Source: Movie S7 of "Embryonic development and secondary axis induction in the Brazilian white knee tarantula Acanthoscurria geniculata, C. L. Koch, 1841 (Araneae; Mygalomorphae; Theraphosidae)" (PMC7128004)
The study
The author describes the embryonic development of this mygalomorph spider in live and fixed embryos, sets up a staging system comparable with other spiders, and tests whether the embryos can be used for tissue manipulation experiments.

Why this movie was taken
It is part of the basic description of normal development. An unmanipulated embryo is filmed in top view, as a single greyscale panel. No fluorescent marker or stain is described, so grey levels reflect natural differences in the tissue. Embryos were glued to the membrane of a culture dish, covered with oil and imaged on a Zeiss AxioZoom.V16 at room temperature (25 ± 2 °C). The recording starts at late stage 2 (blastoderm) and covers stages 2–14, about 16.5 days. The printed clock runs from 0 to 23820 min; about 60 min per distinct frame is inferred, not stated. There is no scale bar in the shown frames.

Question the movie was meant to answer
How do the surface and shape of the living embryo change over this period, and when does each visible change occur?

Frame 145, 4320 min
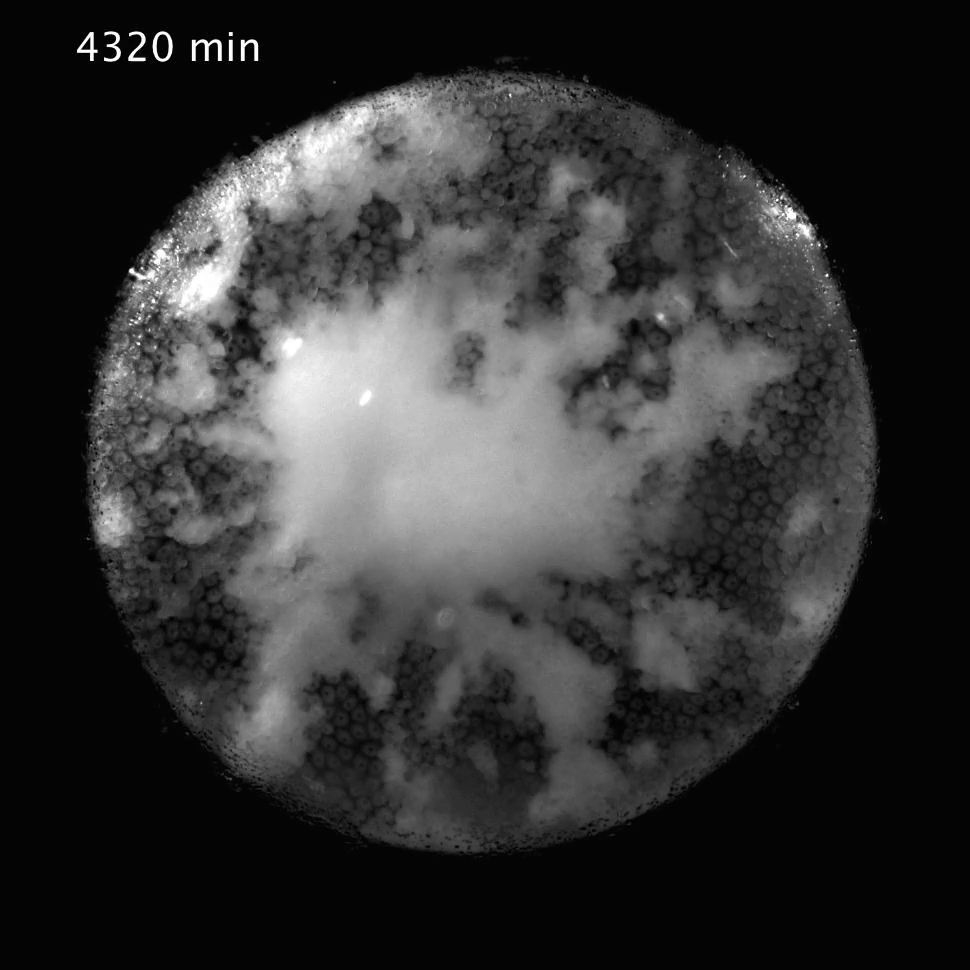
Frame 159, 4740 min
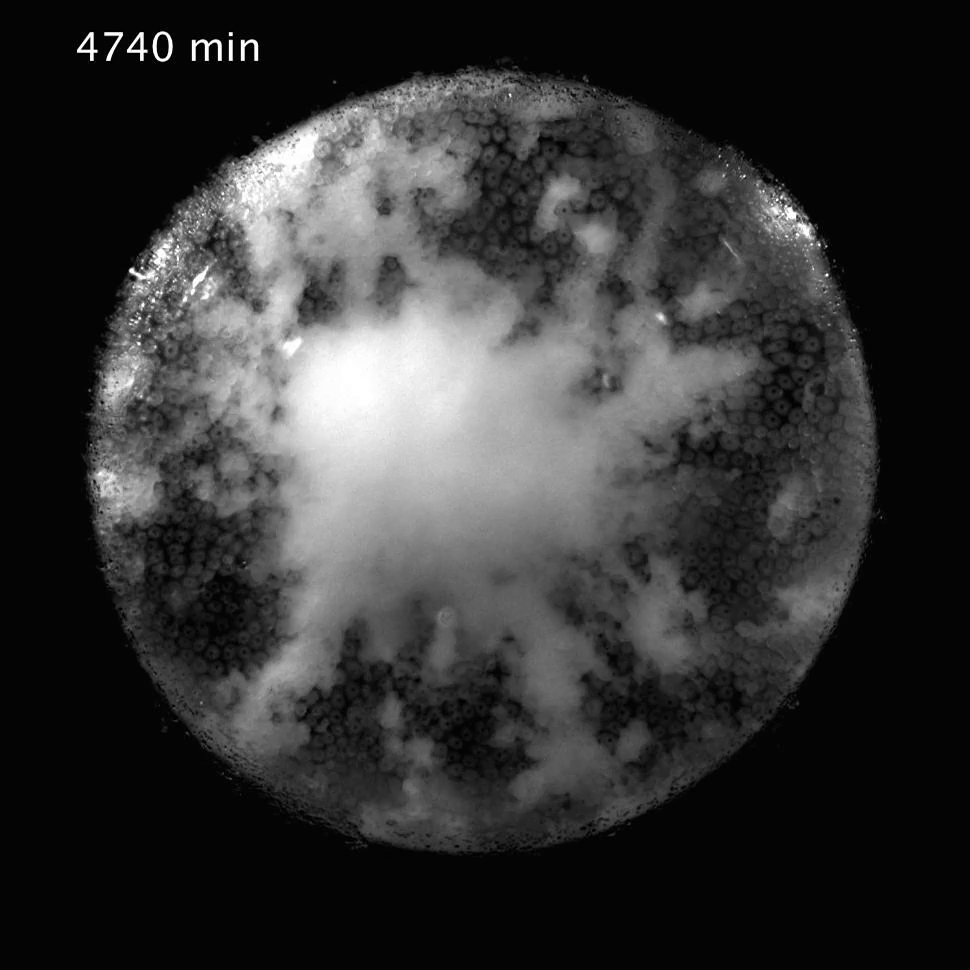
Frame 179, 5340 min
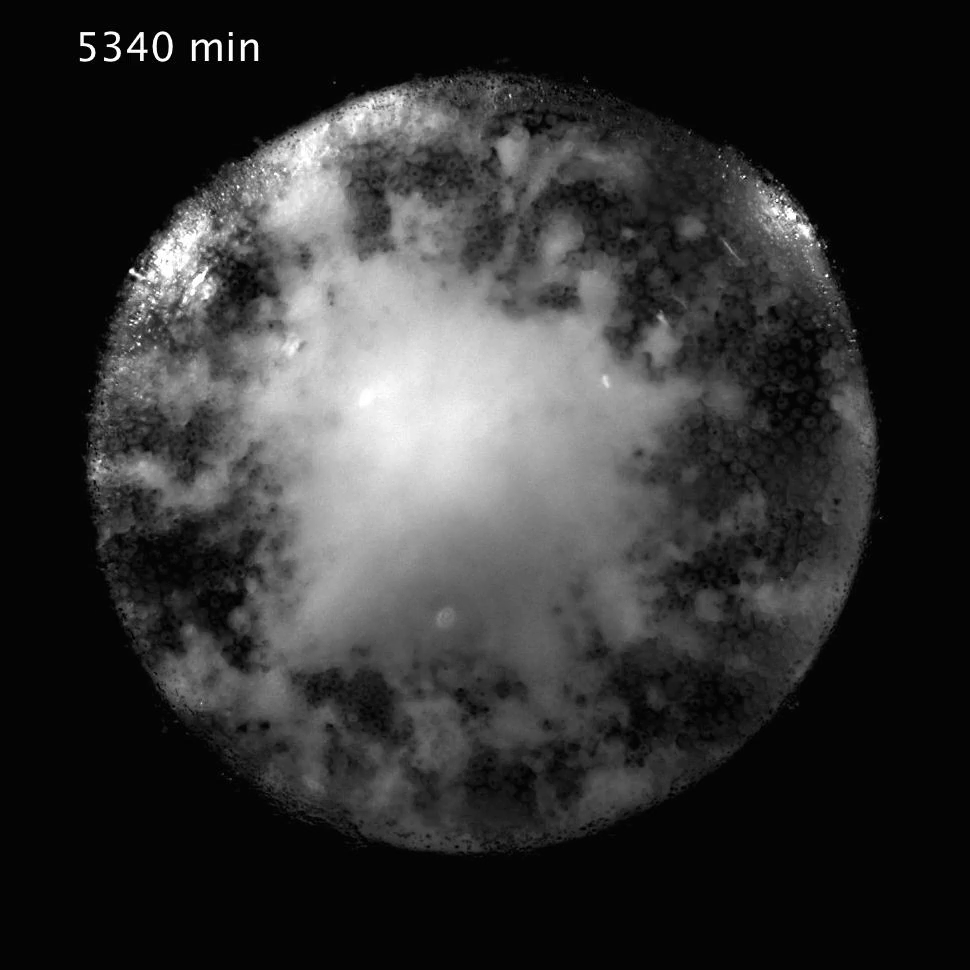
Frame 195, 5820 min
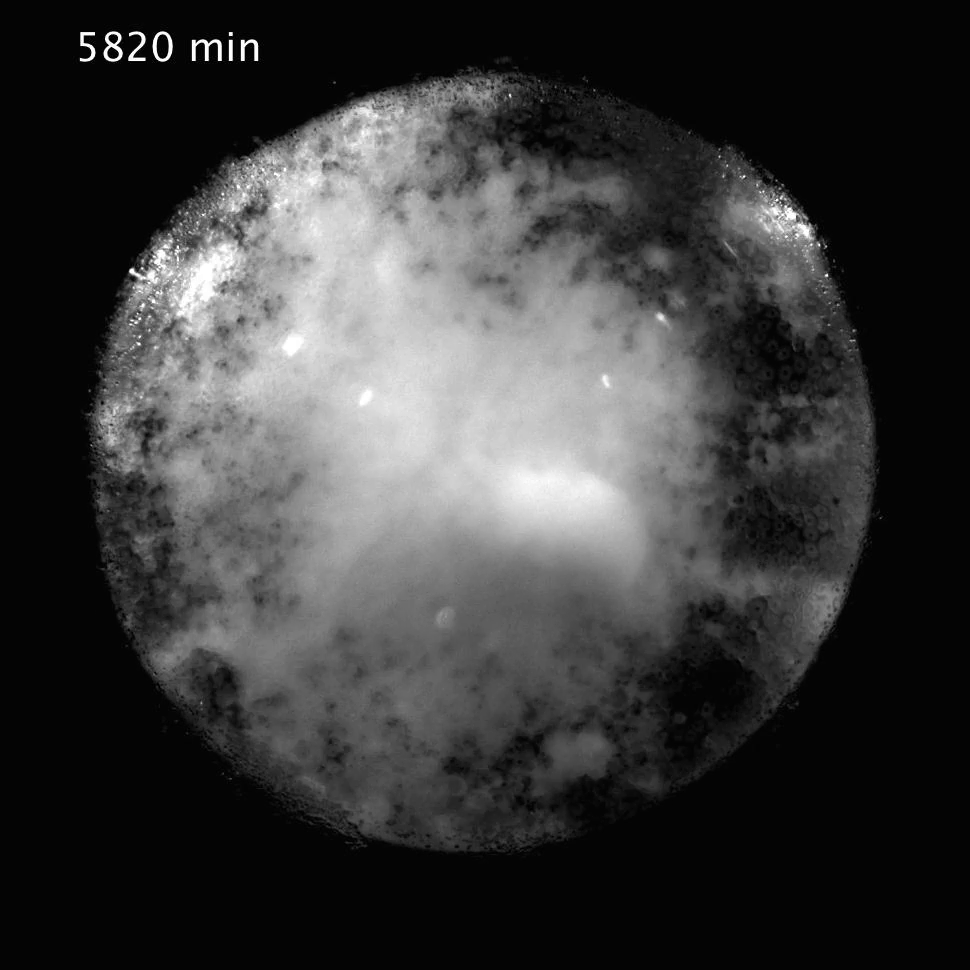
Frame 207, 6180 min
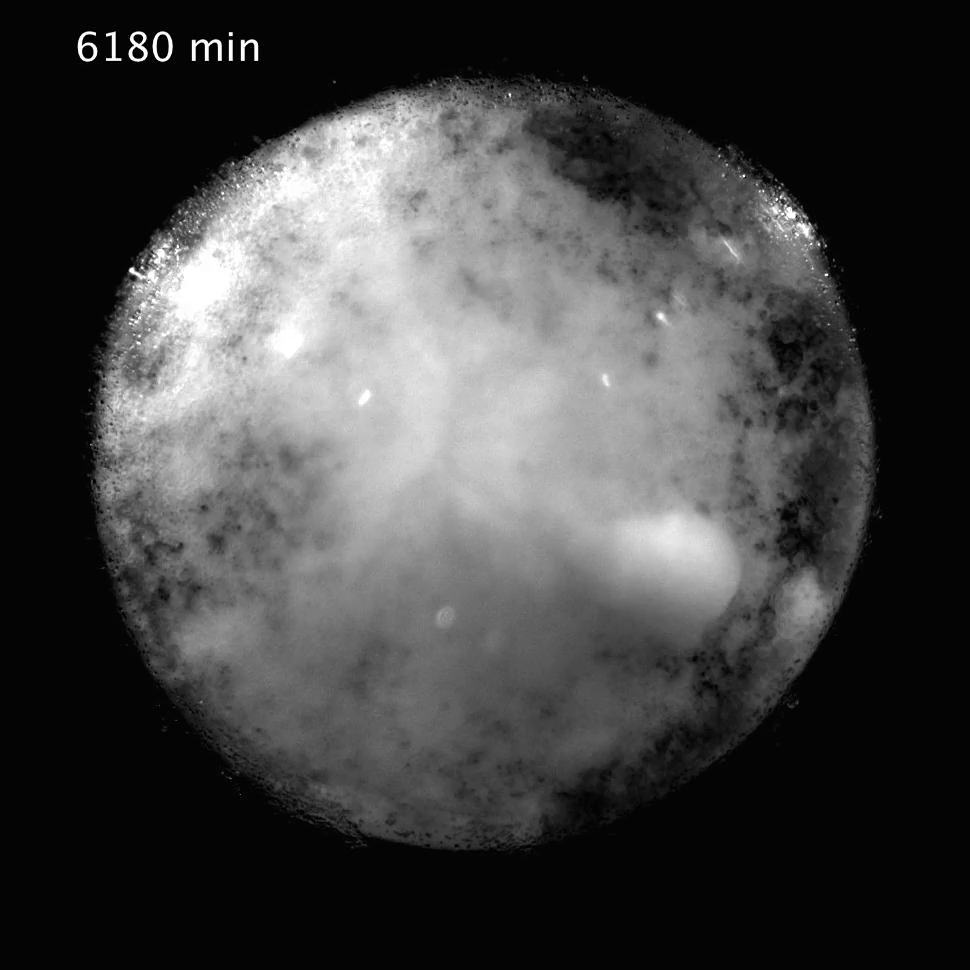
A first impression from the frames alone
The field condenses, then re-spreads over the surface as the thickening emerges and travels. Seen: pale tissue withdraws into a compact, spoked patch (about 3960-4740 min). From about 5520 min it reverses, and by 6660 min haze covers nearly all the visible surface while the compact thickening travels. The reversal coincides with the thickening's appearance. Inference: condensation may end once cells internalise, releasing surface cells to migrate or flatten. Alternatively, new cells could spread beneath the surface layer. Brighter illumination glare on one flank exaggerates the later haze but does not explain loss of dark patches on the opposite flank.

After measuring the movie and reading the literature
Tarantula gastrulating cells gather, then spread out again
In a tarantula embryo pale cells draw together into a central patch and then, as a compact cell cluster leaves that patch, pale tissue covers the visible surface again; this is the gastrulation that the source paper already describes for this very movie.

The layer of the spreading tissue and the cause of the reversal could not be tested: that needs depth imaging, nuclear tracking or ablation.

The reversal itself is real. In the main movie pale tissue is drawn towards a central field at 4-8 px per hour in 4 of 4 sectors at 4440-5160 min, and moves outward in 4 of 4 from about 6060 min; synthetic motion was recovered within about 1%. Dark yolk areas widen, then nearly vanish on all four flanks by 6540 min. The cumulus condenses at about 5400-5520 min and travels towards the rim. The two events coincide within a few hours, with the west slowing slightly earlier.

It repeats in 2 of 2 embryos of a related tarantula filmed in transmitted light: overall flow runs inward near 5 px per hour and turns weakly outward at about 5500-5700 min. So 3 of 3 top-view embryos show it. The repeat is imperfect. Outward medians are small, one embryo's field drifts, and its clear area shows no opening phase, only a fall. Side views show patches dispersing, by eye only.

Lighting is not the sole cause, since motion changes sign. It does contribute: mean grey rises, the northwest saturates, and an added haze would lower contrast too.

Which mechanism? In 2 of 4 sectors, west and north, most dark area was lost before any outward flow, which suits new cells filling in below the surface. In the south and east most was lost around or after the flow turned, so outward movement of surface cells is not excluded. Sections in the source paper show a multilayered embryonic half at stage 5 (Fig 4a), which favours subsurface spread. The claim that internalisation ends the condensation is untested.

The source paper already reports the process for this movie: aggregation complete at 4800 min, then gastrulating cells from the primary thickening spread over the germ-disc while the cumulus shifts, with Fig 3c-e as stills. Figs 2 and 8 add nothing against it. In Cupiennius, cells were earlier described dispersing radially beneath the ectoderm as blastoderm cells converge.

What remains new is speeds and a sector order in one A. geniculata embryo, which S8 does not settle. I score this as ordinary gastrulation, already in the source.

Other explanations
1. Surface cells released from the field flatten or move out (reader's first option). For: outward flow 1-7 px/h after about 6000 min, with most S and E dark loss at or near that time. Against: W and N pale first without outward flow; Fig 4a shows added layers. About 12% as main cause; a part is plausible.
2. Lighting, focus or veiling glare. For: mean grey rises, NW saturates, and additive haze can mimic contrast loss. Against: flow reverses in 3 of 3 embryos, two of them in transmitted light; pale cells break up dark patches locally. About 2% as sole cause. S8 dims abruptly between 6160 and 6480 min, so later S8 grey levels were not used.
3. Local ingression at scattered white patches. The source says smaller gastrulation events occur at multiple positions. This is part of gastrulation and may add to the paling; its share is not measured.
4. Whole-embryo or whole-field drift. For: in the S8 right embryo the field shifts, E is outward from 3920 min on and mostly W and N carry the inward signal. Against: main-movie flow is inward in 4 of 4 sectors, then outward in 4 of 4. Under 3% as sole cause.

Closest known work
PMC7128004 (source, opened): same embryo, sequence and explanation; lacks speeds and sector timing.
PMC3141654 (Cupiennius salei, opened), nearest other paper: blastoderm cells move to the blastopore shortly before and as the cumulus separates, while other cells disperse radially beneath the ectoderm. Same process in an araneomorph.
PMC4618530 (opened): cumulus cells internalise first, later mesendoderm enters centrally and at a ring; cites scattered early ingression in mygalomorphs.
PMC4982120 (opened): germ-disc condensation by cell shape change in Parasteatoda; gathering phase only.
Left as new: only flow speeds and the sector order in one A. geniculata embryo.

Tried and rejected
My first draft said W and S paled before outward flow; the numbers support W and N, not S, and this is corrected. Clear-area measure in S8: the left embryo shows an opening then closing, but the right embryo's total clear fraction only falls (0.67 to 0.08), so by this measure 1 of 2 show the gathering phase; hence flow was measured. Grey thresholds alone: not decisive, as mean grey rises. Relative contrast: robust to gain, not to additive haze. A check returned no output; a check ended before the right embryo, rerun in a check. Automatic cumulus tracking fails before 5640 and after 6180 min. Sector order in S8: inconclusive.

